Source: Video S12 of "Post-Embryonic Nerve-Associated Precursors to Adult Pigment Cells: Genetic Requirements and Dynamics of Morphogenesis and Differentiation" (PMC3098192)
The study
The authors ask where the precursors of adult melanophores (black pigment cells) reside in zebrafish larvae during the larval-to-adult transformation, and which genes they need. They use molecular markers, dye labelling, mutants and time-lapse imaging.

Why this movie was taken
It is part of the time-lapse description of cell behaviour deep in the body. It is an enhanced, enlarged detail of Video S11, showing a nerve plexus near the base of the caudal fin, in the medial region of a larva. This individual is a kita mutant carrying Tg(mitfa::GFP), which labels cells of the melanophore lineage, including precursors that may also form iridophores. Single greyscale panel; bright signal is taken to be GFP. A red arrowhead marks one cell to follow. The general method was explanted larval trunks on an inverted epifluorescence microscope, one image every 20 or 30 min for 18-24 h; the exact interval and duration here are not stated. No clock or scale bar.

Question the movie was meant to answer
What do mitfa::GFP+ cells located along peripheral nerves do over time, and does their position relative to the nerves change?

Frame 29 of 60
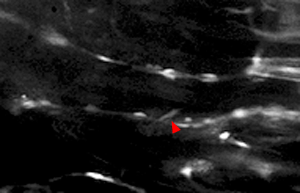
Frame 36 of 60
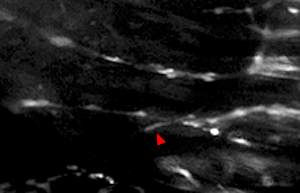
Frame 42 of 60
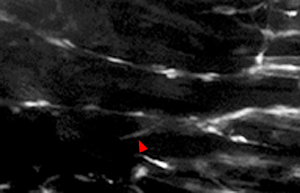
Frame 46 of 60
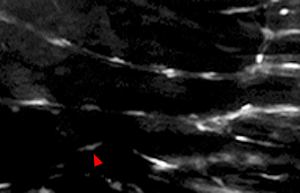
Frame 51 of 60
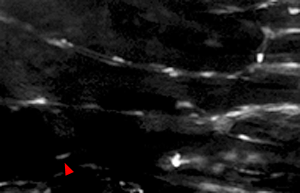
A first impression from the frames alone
The second departing cell reaches the place the first cell had crossed, rounds there and turns back. At frames 49-51 the second cell occupies nearly the same places, relative to nearby residents, as the marked cell did at 29 and 27. It takes them in reverse order, compacts where the marked cell had also compacted, and by 53-54 returns to the fork. The two visits are more than 20 frames apart. Inference: the site may be a physical junction such as an unlabelled branch point or septum, or the first cell may have left matrix or membrane residue that the second cell sensed. The notes treat these as separate excursions. Two cells in a small area could coincide by chance.

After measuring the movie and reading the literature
Two pigment precursors visit one off-nerve spot
In the tail of one young zebrafish, a pigment-cell precursor leaves its nerve and visits, for about three frames, the same spot that another precursor crossed about 22 frames earlier; it rounds up there and goes back, and whether this reflects a hidden side path or chance cannot be told from this film.

The cause cannot be tested here: there is no axon or matrix label and no depth, and the count is two cells in one larva. What follows is a confirmed observation with an open explanation.

The two nerves carry rows of GFP-positive pigment-cell precursors. One, the arrowed cell, leaves the upper nerve at frames 25-26, crosses the gap obliquely, reaches the lower nerve near frames 29-30 and moves on. A second, brighter cell starts on the lower branch, joins the fork, and at frame 48 steps off the lower nerve into the gap. It rounds at frame 50, turns right, and is back at the fork by frames 53-54.

The first reader's comparison holds after registration. Local drift is about 2 pixels. The second cell at frame 50 lies 3.1 pixels from where the first was at 28, and at 51 lies 1.5 pixels from where the first was at 27; the 49/29 pair is looser, 7 pixels. A rounded cell is 8-10 pixels wide. Both cells are roundest at about the same point, at frames 28 and 50. The second has about twice the raw signal, so it is not a copied frame. The overlap is short: at frames 48 and 52 the second cell is 12-14 pixels off the first cell's path.

How surprising is it? Sliding the excursion along the nerve gives so tight a match in 2-4% of positions, but a match within one cell width in 15-35%, and the spot was picked after the fact. Reverse order is almost guaranteed by travel directions. The second cell was also compact in 3 of 8 sampled frames elsewhere, though never as round. No third visit to the central gap was clear; S11 is the same recording, and S6 and S10 gave no clear repeat.

A hidden path or boundary and plain chance are about equally likely. For the first, the source paper's Fig. 3I shows thin tubulin-positive branches leaving a nerve, largely free of GFP cells; against it, nothing here reveals a branch at the spot, and the first cell at frame 28 may be partly out of focus rather than round. A trail left by the first cell is weakly supported: the spot holds no GFP above its surroundings between visits, and the second cell does not continue along the route. Footprints are known in culture, and leaders remodel fibronectin in chick neural crest.

The passages read report departure from nerves generally, not this coincidence. It is a modest lead.

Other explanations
1. Chance, about 45%. For: n = 2, chosen after the fact; a match within 9 px is found in 15% of shifts over the whole nerve and 34-35% over the plexus or cell 2's own range. Reversed order follows almost automatically, since cell 1 travelled left and a cell returning to the fork travels right. Compaction is not special to the spot: cell 2 had aspect 1.27-1.34 in 3 of 8 sampled frames on the lower branch (f26, f30, f36). Against: those frames are saturated, the other five had aspect 1.66-1.95, and none was as round as f50 (1.10); the tight match occurs in only 2-4% of shifts.
2. Trail or residue left by cell 1 and sensed by cell 2, about 7%. For: such footprints are known in culture (PMC8257581). Against: no GFP residue (spot 2.4 at f31-34 and 0.8 at f35-47, neighbours 0.5-5.3; the visits read 42 and 66), though display clipping to black and unlabelled matrix limit this. Cell 2 did not follow the trail across the gap.
3. Apparent overlap of cells at different depths, about 3% as the whole explanation but an open confound. At f28 cell 1 looks disc-like and its raw peak falls 79 to 48 with roughly conserved sum and area, which fits either rounding or defocus. If defocus, the matching round shape is weaker evidence.

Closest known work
Nearest, PMC3098192 (source; opened by passages): the same cells leaving nerves. What is left as new is only the coincidence of two excursions at one spot with rounding and return, in one larva.
PMC8257581 (opened by passages): cultured cells leave long-lived footprints that alter their own and later cells' migration; same idea as the trail rival, but on micropatterns and with other cell types.
PMC10198726 (opened by passages): fibronectin becomes filamentous after chick cranial neural crest leaders pass, and followers are modelled to use it; collective streams, not two separate cells.
PMC6392274 (opened by passages): ectopic pigment cells near spinal nerves in ednraa mutants; the passages read contain no route reuse.
PMC5536867, PMC4552721 (search openings only): contact inhibition of locomotion in neural crest; a turning mechanism, but no labelled partner was seen at the spot.
Seven searches gave no report of this exact behaviour.

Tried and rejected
Drift as the cause: rejected, residents near the site move only about 2 px. Repeated frames: rejected (different brightness). Fluorescent residue: none measurable, while the same box detects both visits. More visits in the central gap: none clearly found in 60 frames; other detections sat beside nerve residents at either end or on the nerve, or were faint flicker. A static branch or line at the spot: not seen in time medians, but no unlabelled structure could be seen this way. General early/late route-overlap statistic, observed v shifted null at the higher threshold: S11 0.225 v 0.178, S6 0.106 v 0.089, S10 0.461 v 0.257; not used as evidence because nerve-bound and slow cells and, in S10, overlaid arrows confound it. Automatic S11-to-S12 template match failed; correspondence was set by eye from residents.

